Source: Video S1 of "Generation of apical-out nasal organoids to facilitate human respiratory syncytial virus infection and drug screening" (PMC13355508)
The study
The authors develop a way to grow organoids from primary human nasal epithelial cells in suspension, without an extracellular matrix gel. They compare culture temperatures (32.5°C and 37°C) and seeding densities, and examine the shape, cell types and function of the organoids.

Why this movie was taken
It is a live view of organoids at the end of differentiation. Cells from one healthy donor (donor 1, a 37-year-old woman) were expanded as a flat culture at 37°C, aggregated in microwells, then kept in suspension in differentiation medium. It shows day 28; the text places it in the 32.5°C condition. The seeding density for this clip is not stated. Single panel, transmitted-light brightfield, greyscale, with no fluorescent marker, drug or virus mentioned. The large rounded bodies are the organoids; the smaller objects around them are not labelled. Frame interval and duration are not stated, and no clock is printed. Scale bar 50 µm.

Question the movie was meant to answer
Do the organoids show any movement of their own at this stage, and if so, where and of what kind?

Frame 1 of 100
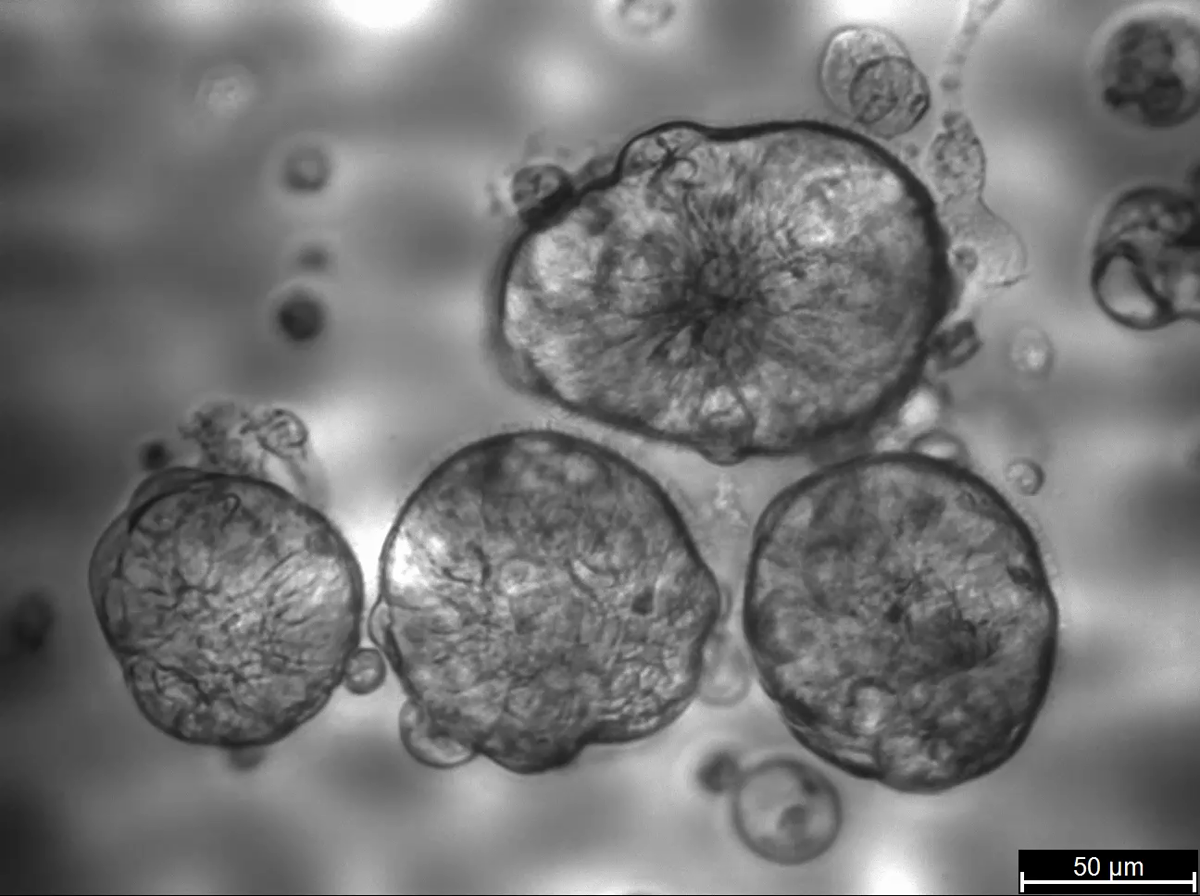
These organoids are small balls of human nasal epithelium. In the nose, basal stem cells renew this lining, goblet cells secrete mucus, and multiciliated cells sweep it along with hundreds of motile cilia each, driven by dynein sliding along the axoneme's microtubules. Each cell is polarized, with cilia on its apical face. In other airway organoids, gel embedding usually turns that face toward an inner lumen, while suspension without matrix often turns it outward. The movie asks whether cilia here beat, and on which side.

At day 28 the four main organoids are compact, roughly 75 to 125 µm across, with smooth, continuous borders that suggest a sealed epithelium. In the largest, cells radiate from a dense centre with no obvious open lumen, as expected if tall columnar cells point their basal ends inward. A faint, fine fringe lines parts of the outer surface, clearest over the top of the middle organoid, and is probably cilia facing the medium; microvilli or adherent mucus could look similar. A few rounded, clear swellings bulge from the margins, and the small bodies nearby are probably shed or dying cells and failed aggregates. One still frame cannot show beating, so motility remains untested.

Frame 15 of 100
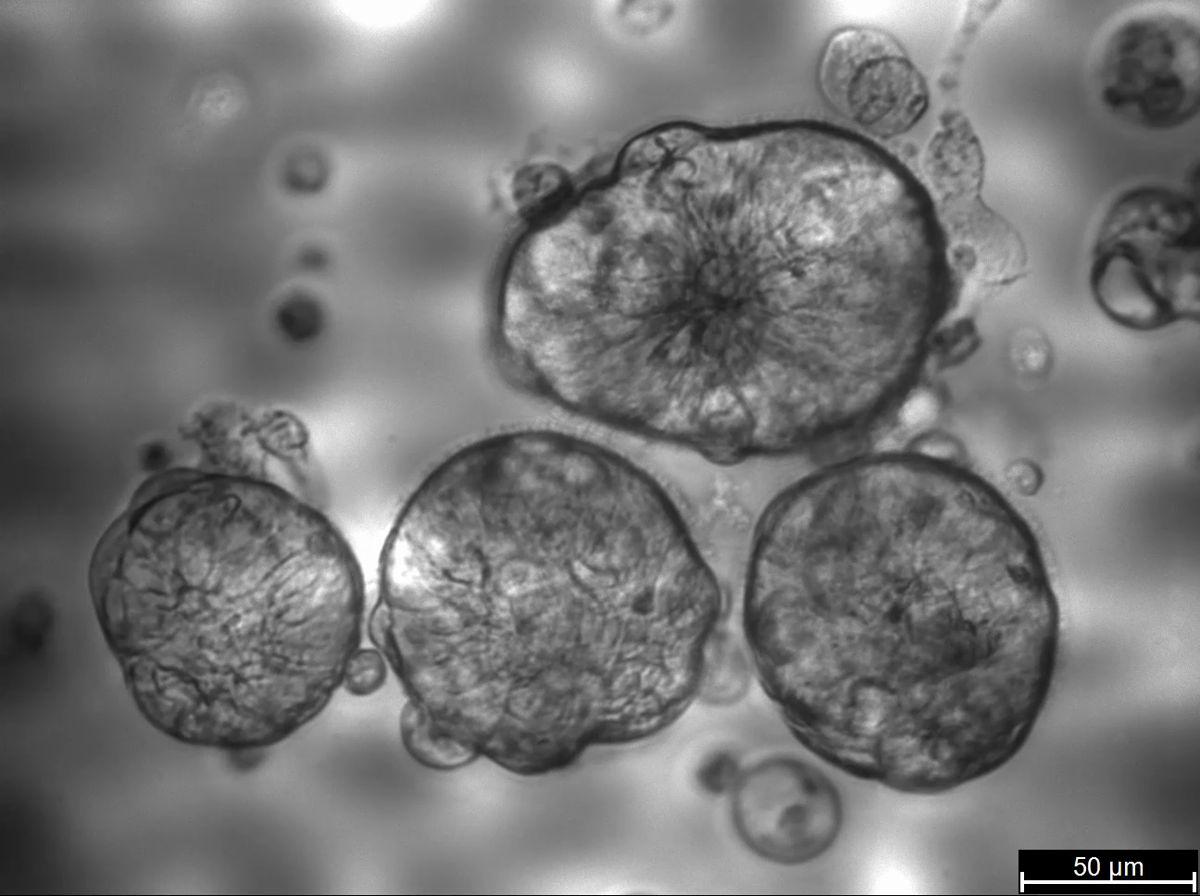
Cilia are beating on the outer surface of these organoids. Over the top and flank of the middle organoid, the fringe facing the medium changes its pattern from one picture to the next, with short hair-like tufts and arched outlines appearing, leaning and vanishing, while the cell border beneath stays sharp and still. On the flank facing the right-hand organoid, one arched outline returns in every second picture. Brightness in the fringe fluctuates about four to five times more than in open medium, so this is far above noise. A layer about 4 to 5 µm deep, moving above a fixed border, is what dynein-driven cilia on an outward apical face would give; microvilli or mucus would not keep changing this way. The film shows each picture for two frames, too coarse to follow one cilium through its stroke or to time the beat.

The beating already moves nearby material. A small cell body beside the right-hand organoid jerks back and forth by about half a micrometre per picture without leaving its place, whereas bodies far from the organoids do not tremble. The granular material between the organoids shifts by about a micrometre. The organoids themselves neither rotate nor contract. A blurred particle well away from them drifts steadily, by 3.7 µm, which ciliary flow or convection could explain.

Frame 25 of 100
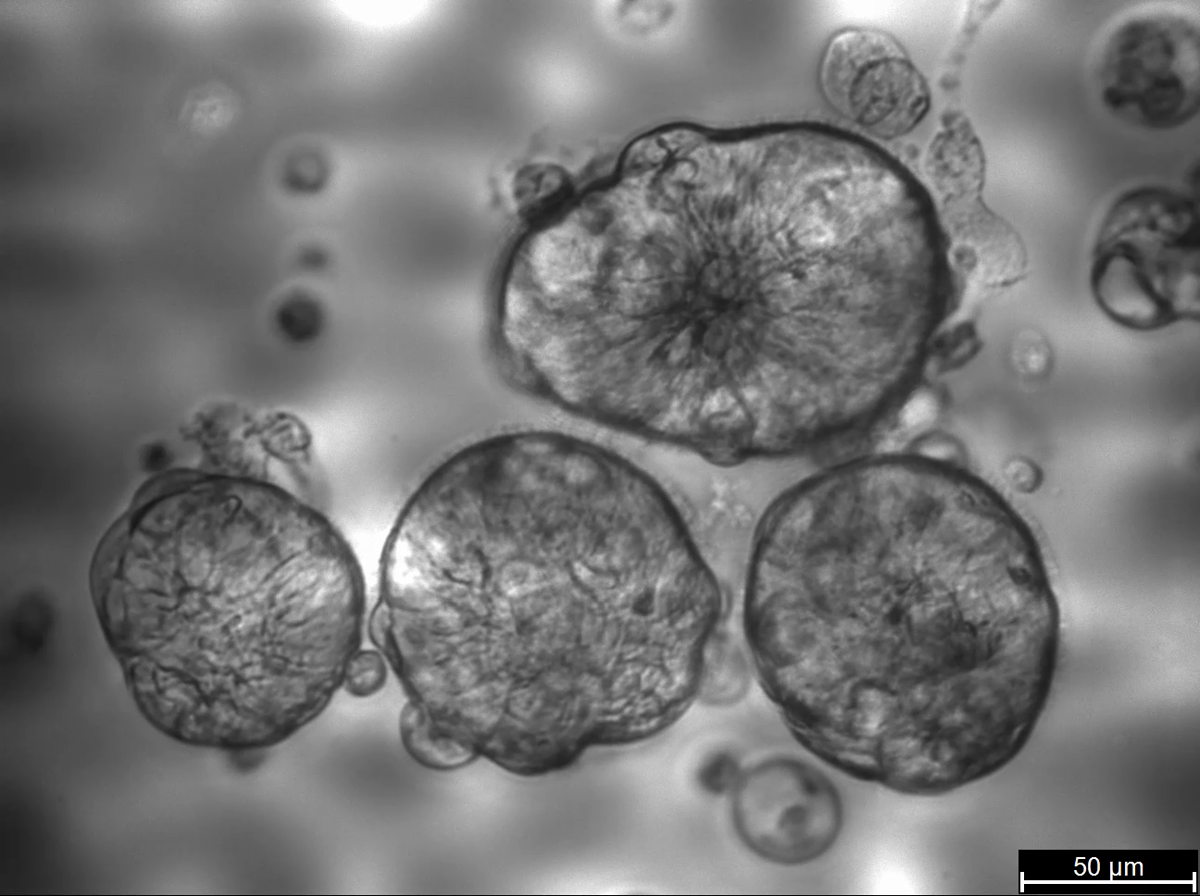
The outward-facing cilia keep beating, and they do so without turning or contracting the organoids. The fringe over the top and flanks of the middle organoid, and along the outer edge of the right-hand one, is rearranged from picture to picture with the same strength as before, while the epithelial border beneath holds. In the largest organoid the radial cells keep their orientation, and the whole body shifts by less than a micrometre. The strokes of neighbouring cells may cancel out, or the organoids may be held by the dish or adherent debris. In nasal spheroids grown from brushings, healthy ones with beating cilia came in two kinds, large spheroids that spun and smaller ones that did not [PMC5364668], so lack of spinning does not mean weak cilia.

The small body beside the right-hand organoid keeps jerking by up to almost a micrometre per picture. The granular material between the organoids creeps on by about another micrometre: grains nearer the right-hand organoid move toward the largest, while grains beside the middle one move the opposite way. Opposed movement within one gap fits local ciliary flow better than a uniform drift.

The distant particle drifts 3.4 µm farther, a separate and less informative movement.

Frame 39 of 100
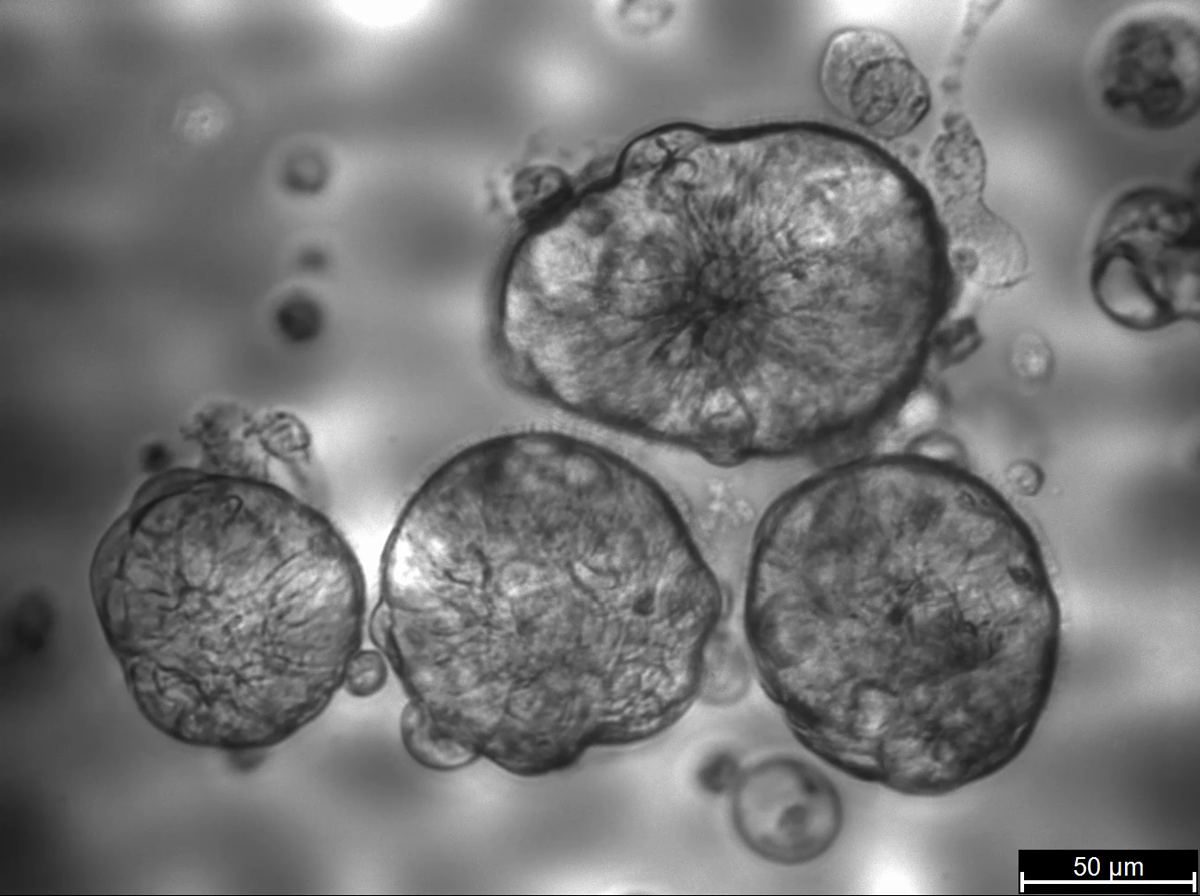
Ciliary beating continues on the outer faces, and its effect on the surroundings becomes easier to see. Along the flank of the middle organoid facing the right-hand one, the fringe forms a different set of arched and tufted outlines in each picture while the border beneath stays still, as many cilia caught at different points of their strokes would look. Over the body of the largest organoid, the brighter patches near its margins also shimmer, though its dense centre does not. That could be cilia on faces above or below the focal plane, or cilia in small hidden spaces; brightfield cannot tell these apart.

The granular material between the three organoids is slowly turning. Grains beside the right-hand organoid move about 1.4 µm toward the largest, while those beside the middle organoid move a similar distance the other way. A small circulation confined to this gap is what beating surfaces on several sides could drive. In the nose, the same work moves mucus in one direction; here closed surfaces face each other, and fluid probably recirculates.

The organoids hold their positions to within a fraction of a micrometre. The small body beside the right-hand one jerks by up to 1.3 µm between pictures, and the distant particle drifts 3.8 µm, near its earlier pace.

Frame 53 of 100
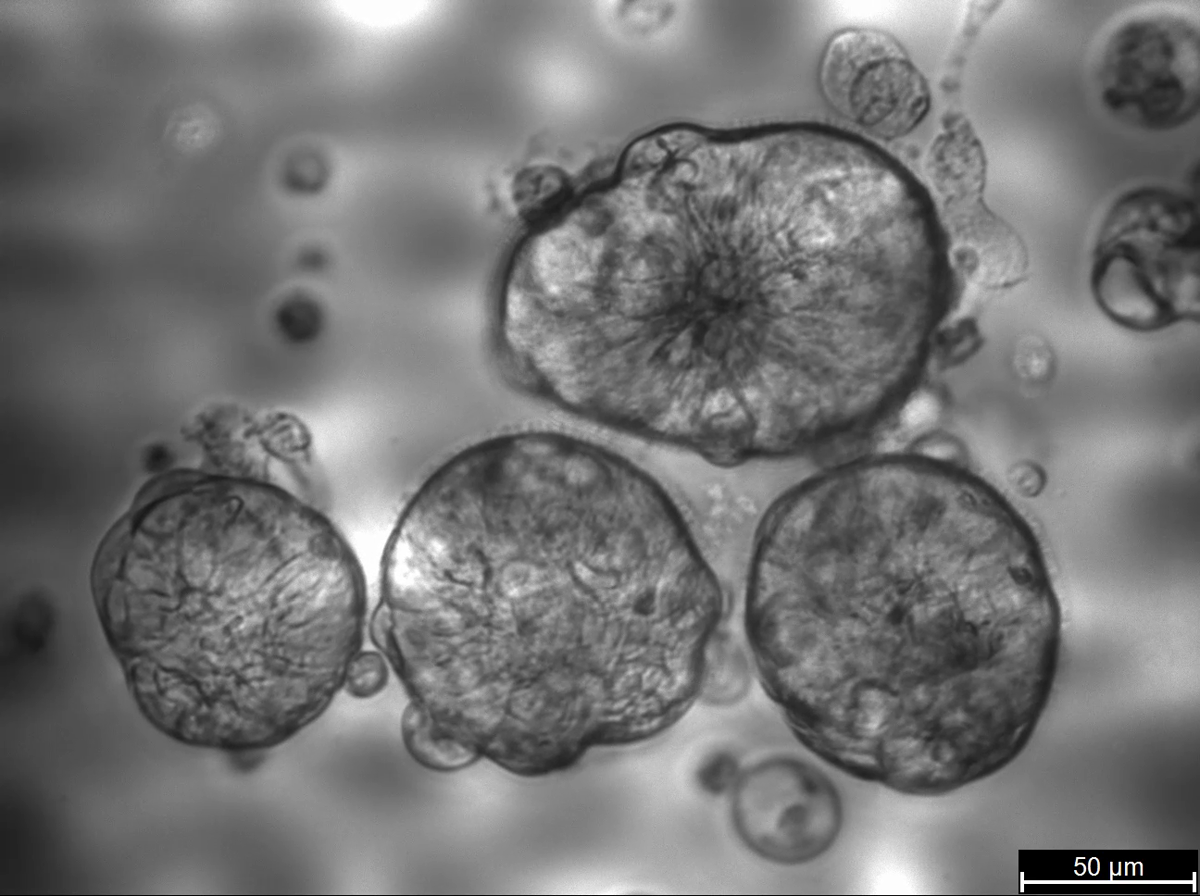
The cilia beat on with no loss of vigour, visible on more than one organoid. The fringe keeps rearranging over the top and flank of the middle organoid, and also along the top of the largest and the outer edge of the right-hand one. This places motile cilia on an outward apical face in at least three of the four organoids. The activity is patchy: the lower border of the middle organoid shows little of it, so ciliated cells may be fewer there or lie out of focus.

A dark cell body lodged against the flank of the largest organoid now rocks by about 1 µm from picture to picture, while bodies resting far from any organoid move by less than a tenth of that. It is probably being struck by cilia or rocked by the flow beside them.

The granular material between the organoids keeps turning. Grains beside the right-hand organoid advance about 1.5 µm toward the largest, and grains along the middle organoid move about as far in the opposite direction. The largest organoid's radial cells still keep their orientation, so forces strong enough to move loose cells and grains are not moving whole epithelia. The distant particle drifts 4.0 µm.

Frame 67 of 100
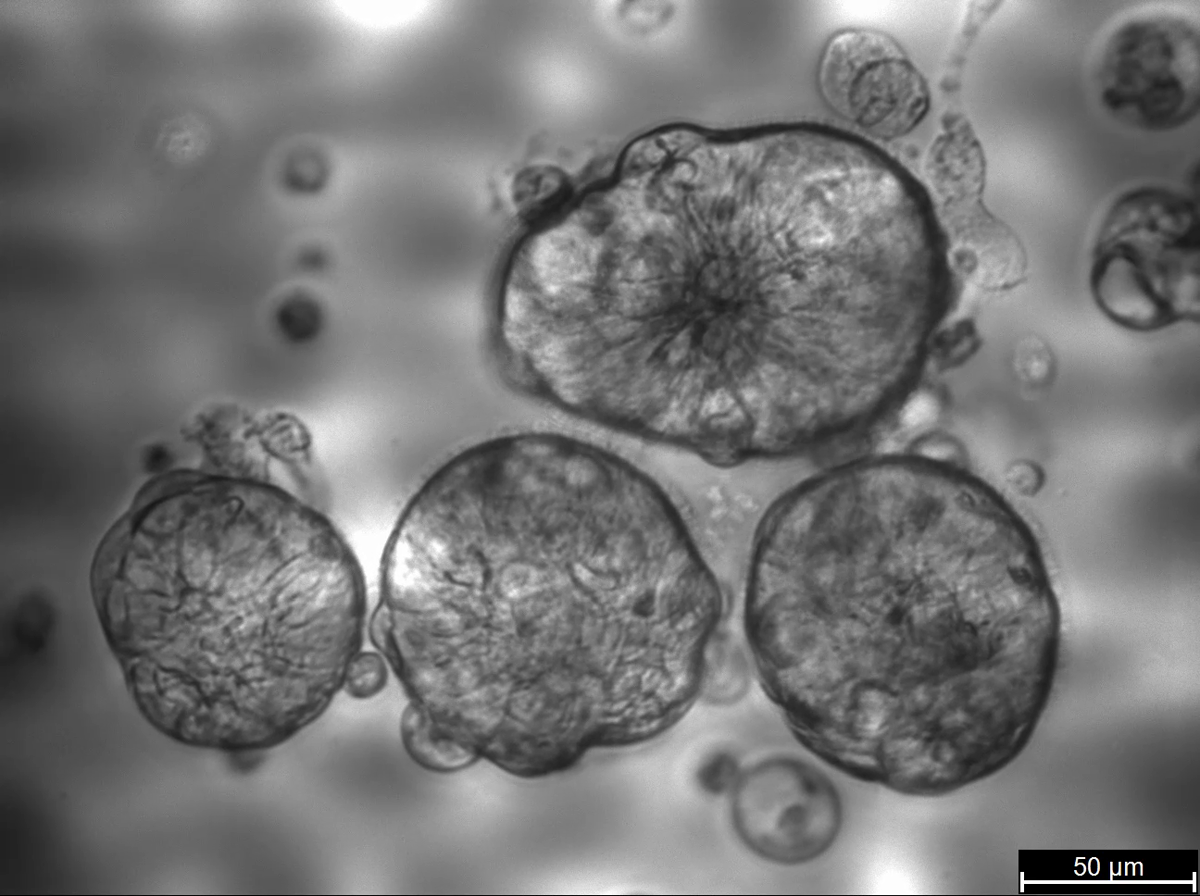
Ciliary beating persists, and nothing new starts. On the flank of the middle organoid, dark arched outlines in the fringe shift along the surface between pictures while the cell border below them does not move. The fringe on the right-hand organoid is also active. The sampling remains too slow to show the direction of the effective stroke.

The small body beside the right-hand organoid is at its liveliest so far, jerking by about 1 µm on average and up to 1.6 µm between pictures, in both directions rather than as a one-way shift. This fits repeated pushes from the cilia beside it better than convection, which would carry it along. It is probably tethered by mucus or by contact, since it does not leave.

The granular material between the organoids continues its slow turn, by about 1 µm on each side of the gap. A fainter body beyond the largest organoid drifts by just under 1 µm toward the right-hand one, and the distant particle moves 4.2 µm, much as before. The organoids themselves do not rotate or contract, and the right-hand one shifts by only a fraction of a micrometre.

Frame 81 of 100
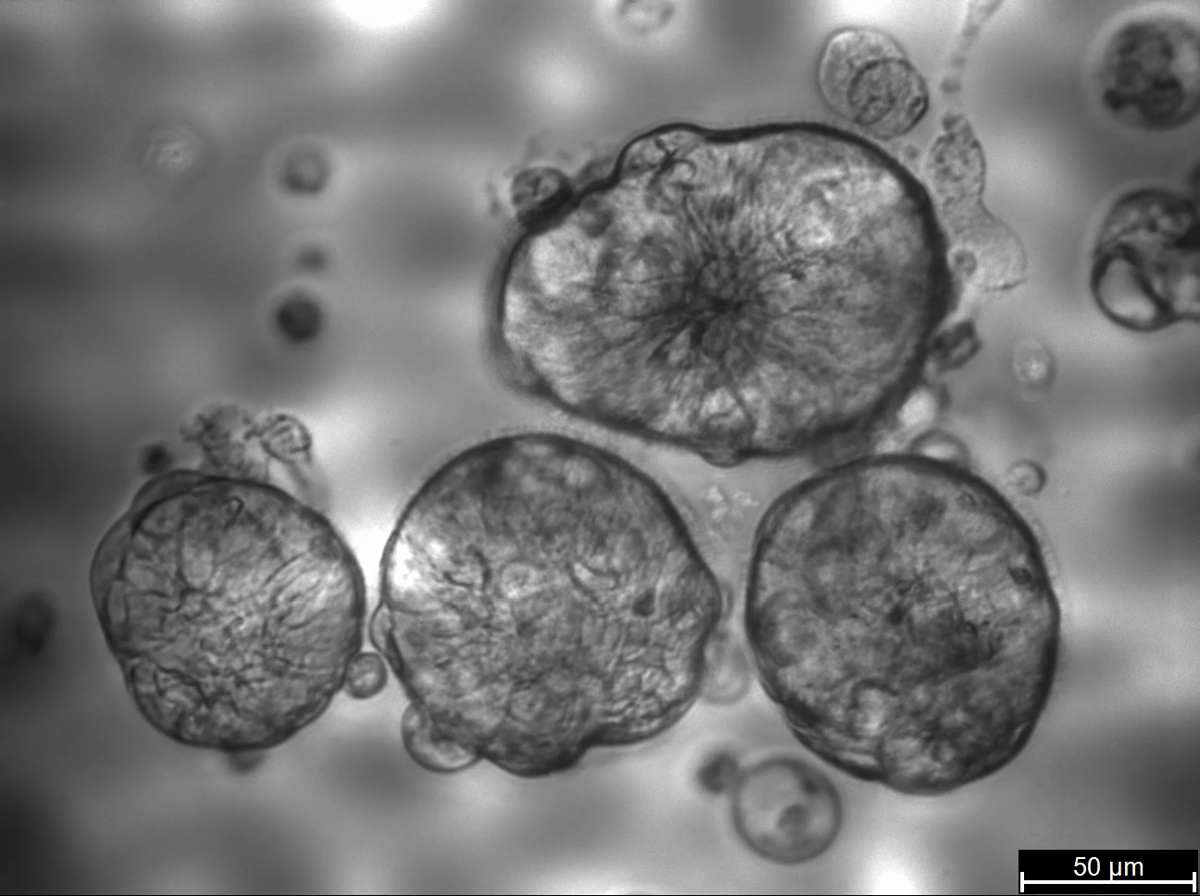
The cilia keep beating at the outer surfaces, with the fringe of the middle and right-hand organoids changing as strongly as in earlier pictures. Steady activity with no pauses or fading suggests that these multiciliated cells keep their dynein supplied with ATP throughout. No wave can be traced from cell to cell, so coordination between neighbours is not shown.

The surface still moves its surroundings more than itself. The small body beside the right-hand organoid keeps jerking, by about 0.6 µm on average, although its position at the end of the interval is little changed. Grains in the gap move by about 1 µm beside the right-hand organoid, toward the largest, and by slightly less the other way beside the middle one, continuing the slow circulation there.

The largest organoid keeps its radial cells and dense centre in place, and its neighbours neither turn nor change outline. The distant particle drifts 4.2 µm farther from the largest organoid and fades somewhat, so it may also be changing depth; whether cilia drive it cannot be told.

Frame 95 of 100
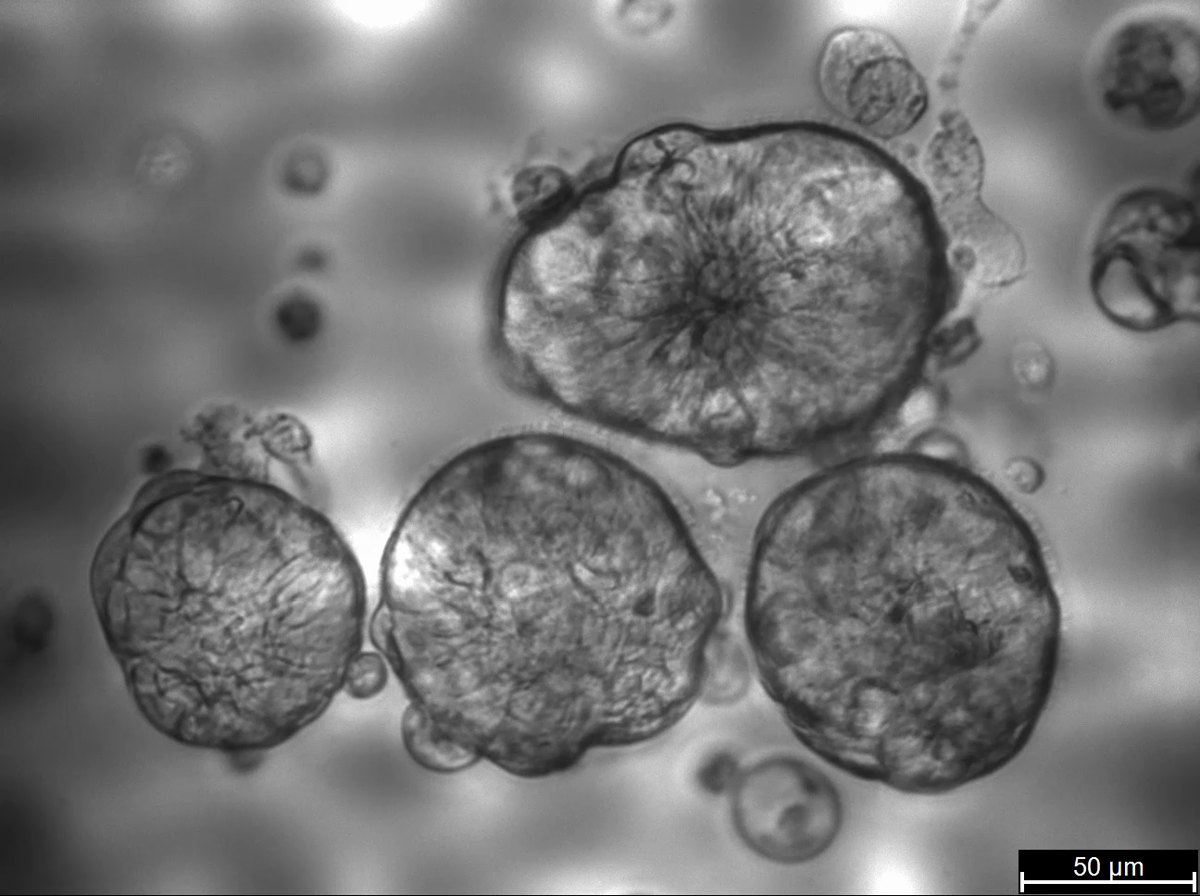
Outward-facing cilia are still beating near the end of the clip. The fringe on the middle organoid again shows a new set of tufts and arches in each picture above a fixed border, and the right-hand organoid and the top of the largest stay active too. Sustained beating at day 28 means that cells in these organoids have differentiated far enough to build working axonemes. It also shows that an apical face is exposed to the medium, at least in patches.

The granular material between the organoids has kept reshaping as it turns: grains beside the right-hand organoid move another 1 to 1.5 µm toward the largest, and grains along the middle organoid about 1 µm the other way. The small body beside the right-hand organoid jerks by up to 1.5 µm between pictures, and the cell body lodged on the largest rocks by about 0.4 µm. These are small movements, so the ciliary flow is either weak at this distance or resisted by mucus and contacts.

The largest organoid keeps its radial cells and dense centre fixed, and none of the four rotates, contracts or changes outline. The distant particle drifts 3.7 µm farther away.

